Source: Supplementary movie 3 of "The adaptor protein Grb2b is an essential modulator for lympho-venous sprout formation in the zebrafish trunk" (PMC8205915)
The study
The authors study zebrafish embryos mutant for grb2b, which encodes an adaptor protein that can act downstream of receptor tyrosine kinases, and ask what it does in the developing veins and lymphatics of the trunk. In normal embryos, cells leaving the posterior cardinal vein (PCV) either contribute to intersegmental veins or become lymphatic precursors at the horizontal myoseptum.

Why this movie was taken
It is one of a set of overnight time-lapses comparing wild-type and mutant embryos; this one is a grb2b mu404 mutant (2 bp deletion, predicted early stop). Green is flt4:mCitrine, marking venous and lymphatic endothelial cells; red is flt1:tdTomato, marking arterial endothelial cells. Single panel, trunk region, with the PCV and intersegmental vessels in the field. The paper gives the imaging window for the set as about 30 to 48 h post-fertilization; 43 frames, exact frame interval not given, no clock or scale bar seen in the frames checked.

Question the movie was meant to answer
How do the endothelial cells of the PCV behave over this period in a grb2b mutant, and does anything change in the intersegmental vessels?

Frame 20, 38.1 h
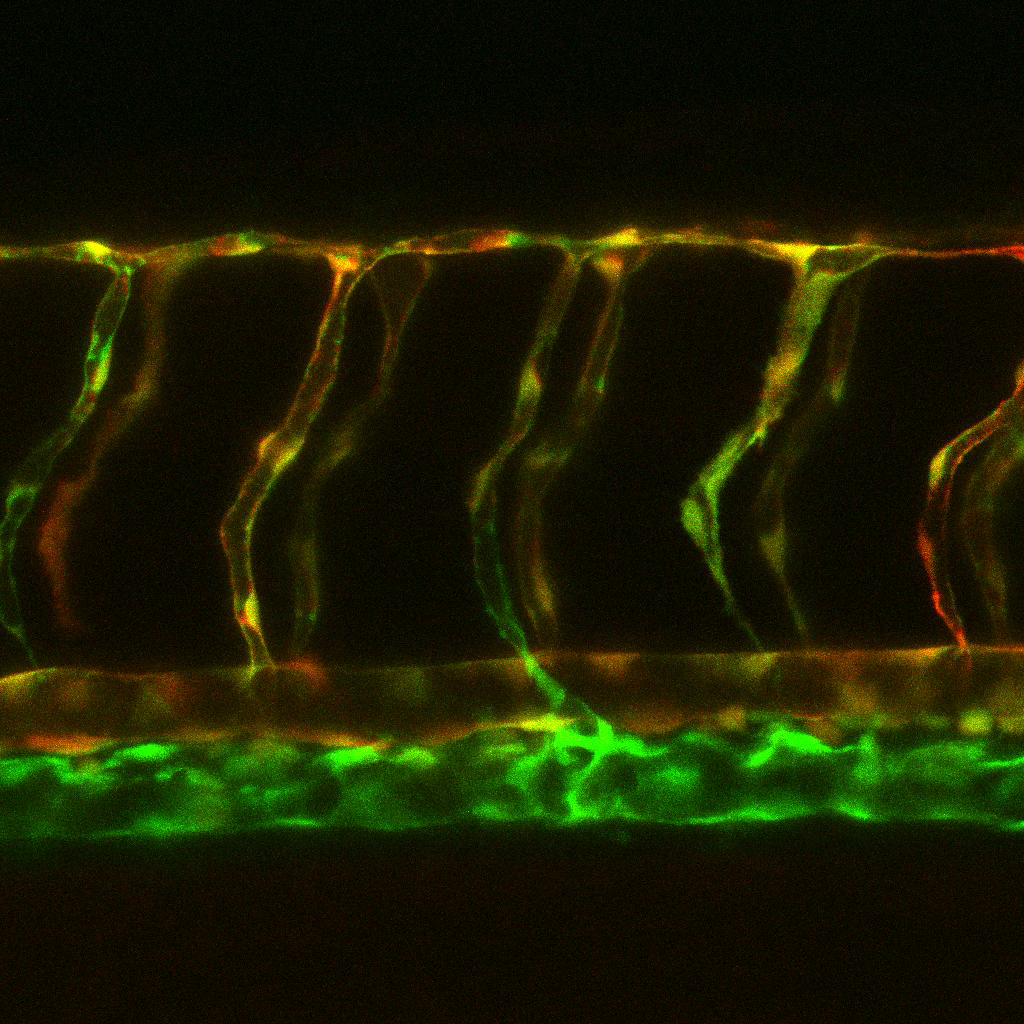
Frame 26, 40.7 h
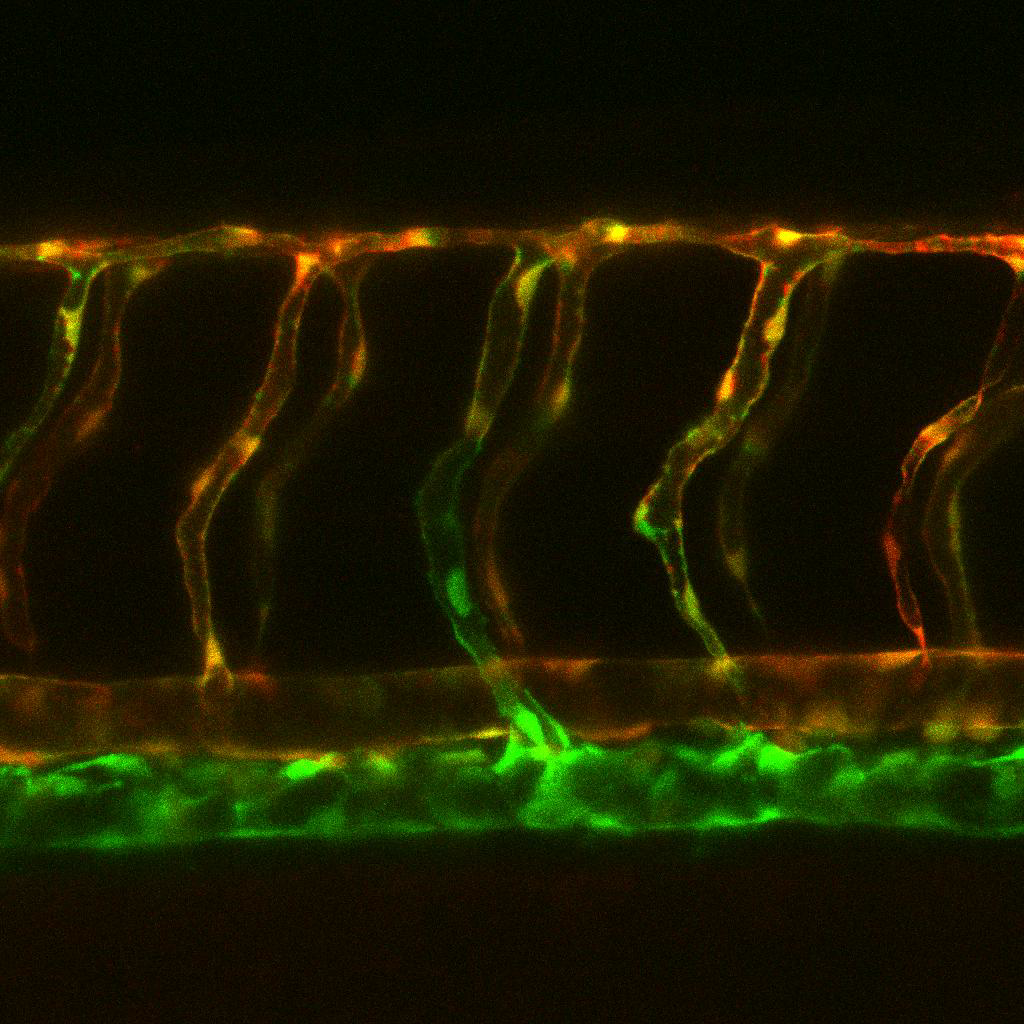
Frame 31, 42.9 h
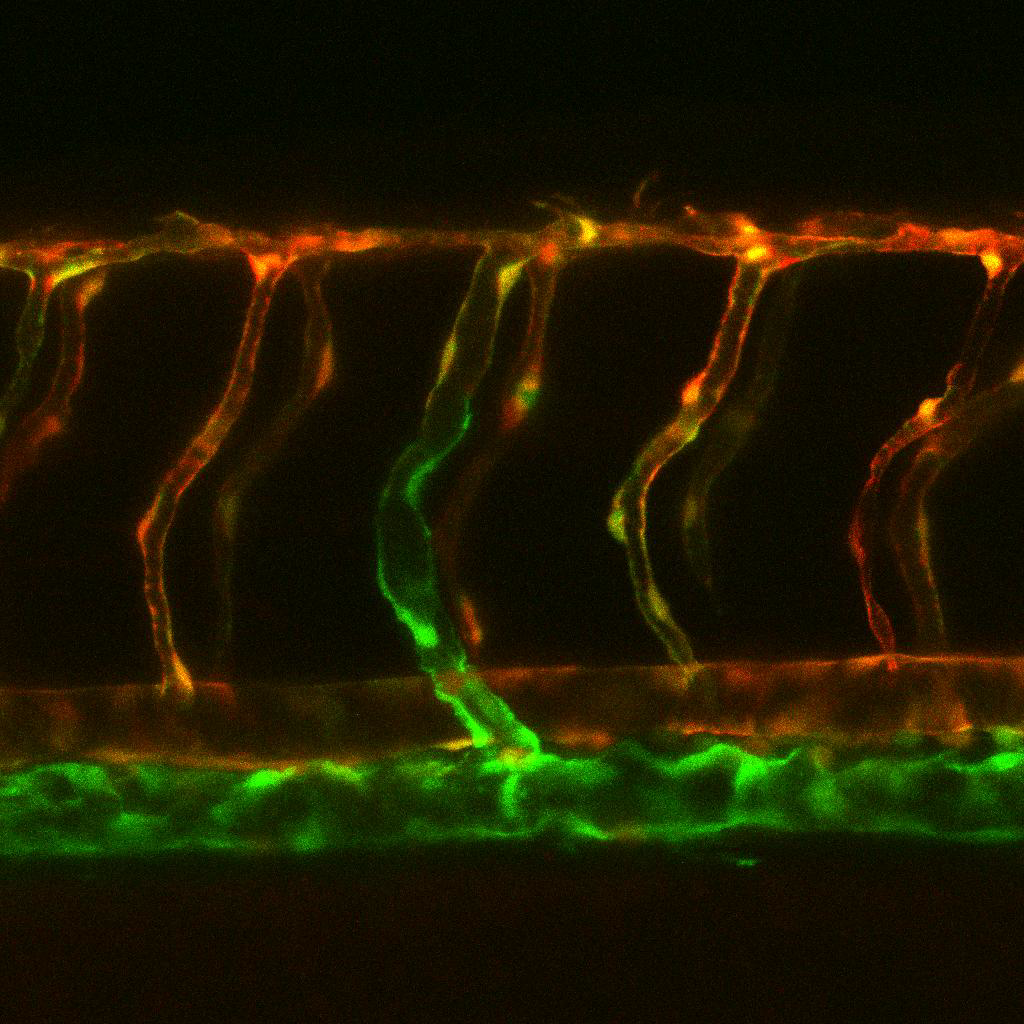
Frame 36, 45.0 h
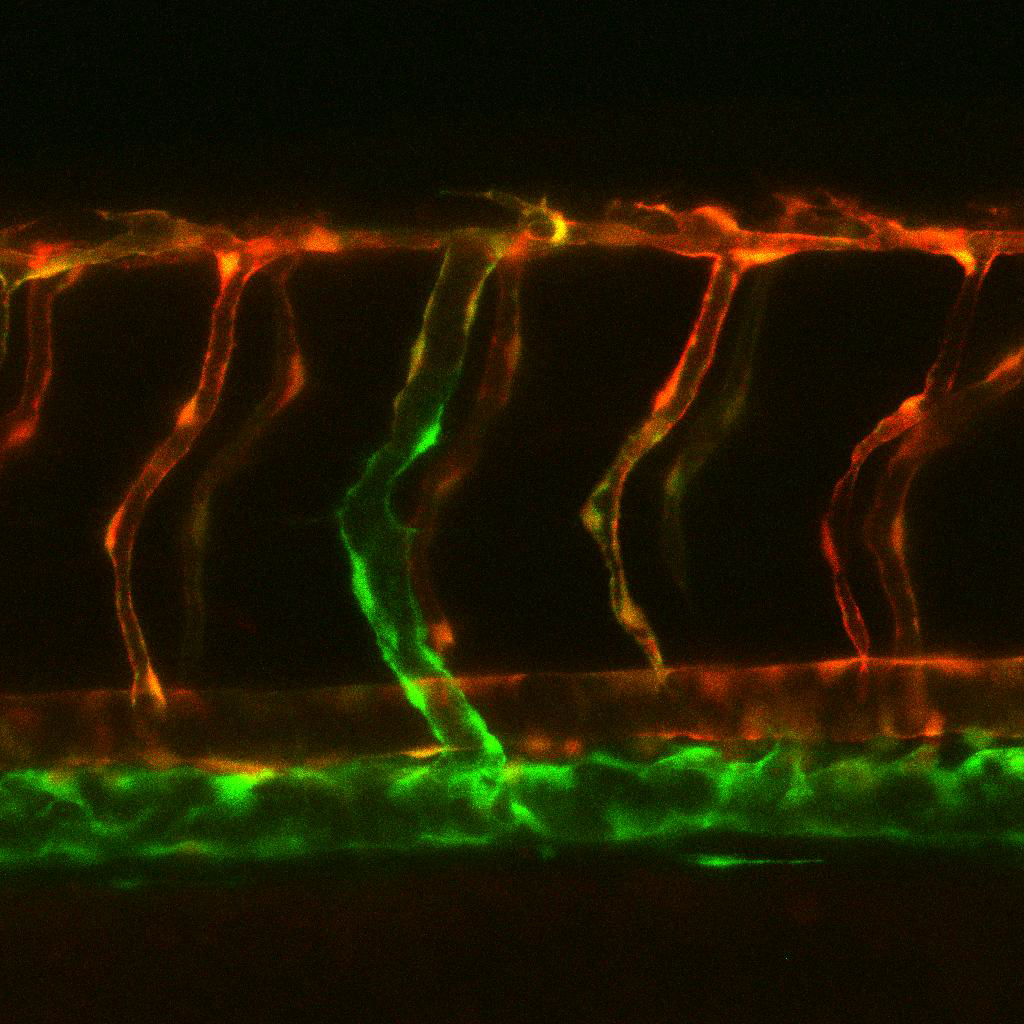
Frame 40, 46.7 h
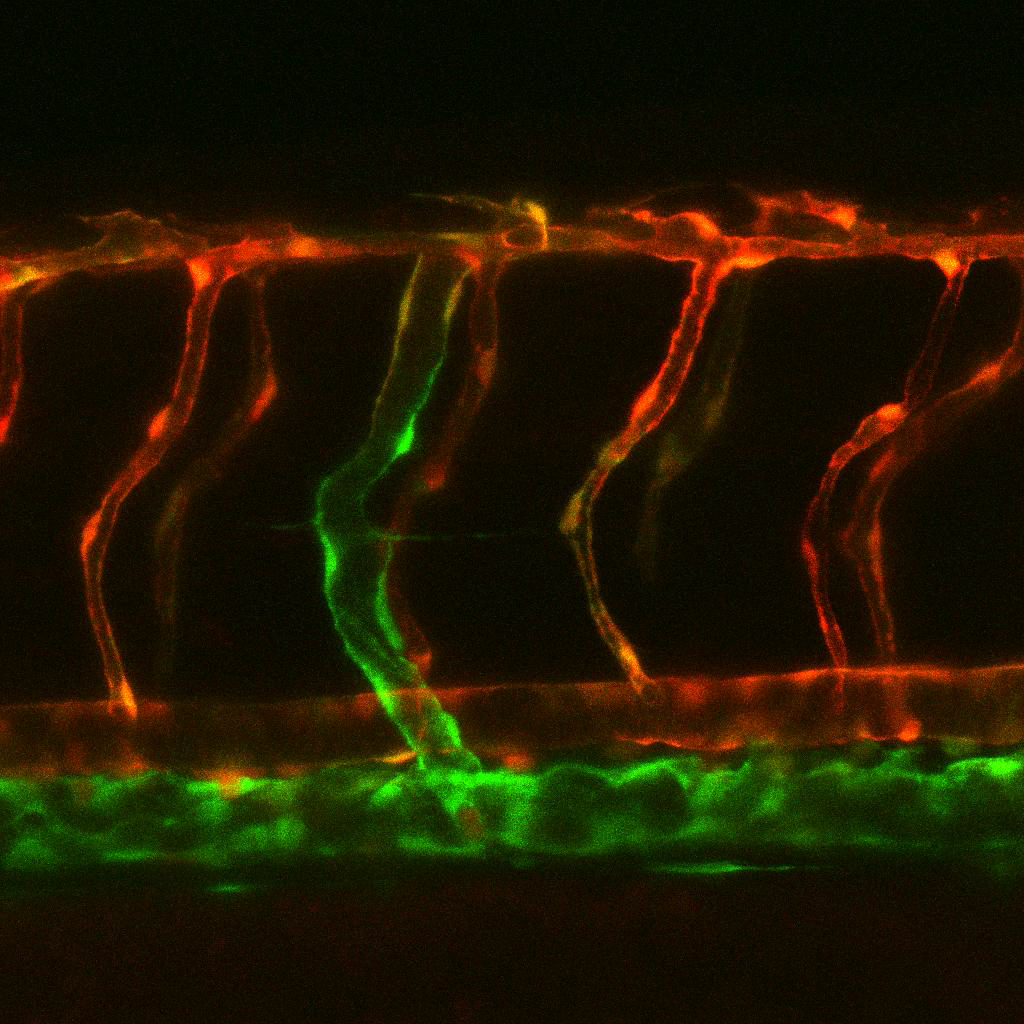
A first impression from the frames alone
Secondary sprouting looks all-or-none: one sprout completes every step while the rest of the vein stalls at the aortic floor. Seen: one flt4-high process rises at about 36.4 h, meets an ISV by about 37.3 h, feeds cells in and opens into a wide tube by 42.9 h. PCV cells elsewhere bulge and raise spikes but never complete a crossing. Established: Flt4/Vegfc drives this wave, and Grb2 can couple receptors to Ras-Erk. Inference: lowering adaptor dose may reduce the chance of crossing a start threshold without damaging the later steps, so a sprout that starts runs normally. Maternal Grb2b or a paralogue could supply the residual activity. One embryo cannot separate this from simple delay.

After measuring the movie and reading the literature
One mutant vein sprout succeeds; others fall short
In this grb2b-mutant fish one vein sprout crosses the aorta and turns an artery into a vein while its neighbours fail, but a sprout in a second mutant starts and then stalls, so sprouting is not all-or-none, and the source paper already shows and counts these outcomes.

Cause cannot be tested here: no film reports Erk, Notch or maternal Grb2b, and mutant sprout speed could not be compared with wild type. What can be checked is whether a sprout that starts also finishes.

The central event is real, once in one embryo. One position on the posterior cardinal vein sends a flt4-high process over the aorta, joins an intersegmental vessel at frames 17-18, and that vessel becomes a wide flt4-positive tube while its neighbours stay arterial. Bleaching alters the overall colours but not one vessel selectively.

The timing and the contrast need correcting. The site is already a bright hump hours before the crossing, marked by the authors at 32.5 hpf. A faint strand joins it to the vessel base in frames 10-14 and fades in frame 15, before the bright process rises. Under the neighbouring vessel a thin process passes the aortic floor in frames 7-8 and is gone by frames 11-13; it only just exceeds the strongest ridge elsewhere, so I rest it equally on the eye. It is probably the retracting filopodium marked in Fig. 6e. My tip-height measure could not separate hump or thin process from background.

The all-or-none reading predicts that starters finish. In the only other mutant film, a sprout is visible from about frame 15 to the end, frame 36, without a visible join to the vessel beside it, although its tip touches the aortic roof at times. In the wild-type film, four of four positions in view carry sprouts on their vessels by frame 16. The published count is decisive: of 184 mutant positions, 54.4% show nothing, 39.1% fail part-way, 6% make a vein and one makes a lymphatic precursor. About 12 of 84 active positions finish, and roughly 12 of 36 emerged sprouts by bar reading, against about 39 of 40 in wild type. Initiation is still the commonest failure, which is the part of the first reading that survives.

The authors' account fits better: weakened signalling reduces sprouting, and emerging sprouts survive if they connect to a receptive vessel. Dll4 knock-down makes most mutant vessels venous, and without vessels almost no sprout persists. Fate pre-patterning is known from wild type. That this vessel had low Notch is inferred. Delay may contribute: static counts give more veins than the films, but stages and regions differ.

Event, failures and frequencies are in the source paper. Only the early strand is left over, from one event.

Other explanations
1. Start threshold followed by normal completion (first reader): about 0.07. For: most positions never start; the one successful sprout proceeds to a lumen in a few hours. Against: the stalled sprout of movie 2 (1 of 1 there) and about two thirds of emerged sprouts failing in the published count. Missing test: speed of completed mutant sprouts against wild type; it could not be run, because wild-type sprouts are already on the ISVs at the first frames and no interval was found.
2. Delay: about 0.15, possibly contributing. For: this sprout joins only at frames 17-18; static counts give more veins (about 11 of 40; about 2.7 of 14 at 2.5 dpf by bar reading) than the 6% filmed. Region and stage differ or are not stated. Against: in mutants the thoracic duct is largely missing at 5 dpf and at 2.5 dpf most ISVs remain arteries. Missing test: later filming of the same embryos.
3. Local differences in maternal Grb2b or Grb2a: about 0.03, untested; grb2a copy number did not change trunk lymphatics.
4. Artefact: below 0.02 for the remodelled vessel (present for 25 frames).

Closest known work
PMC8205915 (source, opened): nearest; same movie, same sprout, scored across 184 mutant positions, explained by residual non-Grb2b signalling and ISV Notch state. What is left as new: only the faint strand that precedes the crossing, one event.
PMC6737902 (opened, passages): ISVs are Notch-pre-patterned before sprouts arrive, and at least 77.5% of 40 future arteries carry transient lumenised connections. Same contact step; not grb2b mutants.
PMC6516831 (opened, passages): MZ yap1 mutant sprouts thicken, retract or loop; PLs fall while vein cell counts stay normal. Similar partial failure, different gene.
PMC6045644, PMC7904002, PMC10900589: search abstracts only.

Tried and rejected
First aortic floor/roof fit failed in movie 2; replaced by a roof fit with a fixed aortic height set by eye (82 and 78 px). The roof fit still jumps in movie 2 frames 10 and 20; frame 10 was measured but not used, frame 20 left out. Tip height could not separate the hump or small spikes from the aortic floor; a narrow-ridge test was added, which confirms the strand and gives only marginal support for the thin process. Sprout speed against wild type was not measurable. Two searches for the flt4-domain/ERK work did not find it.

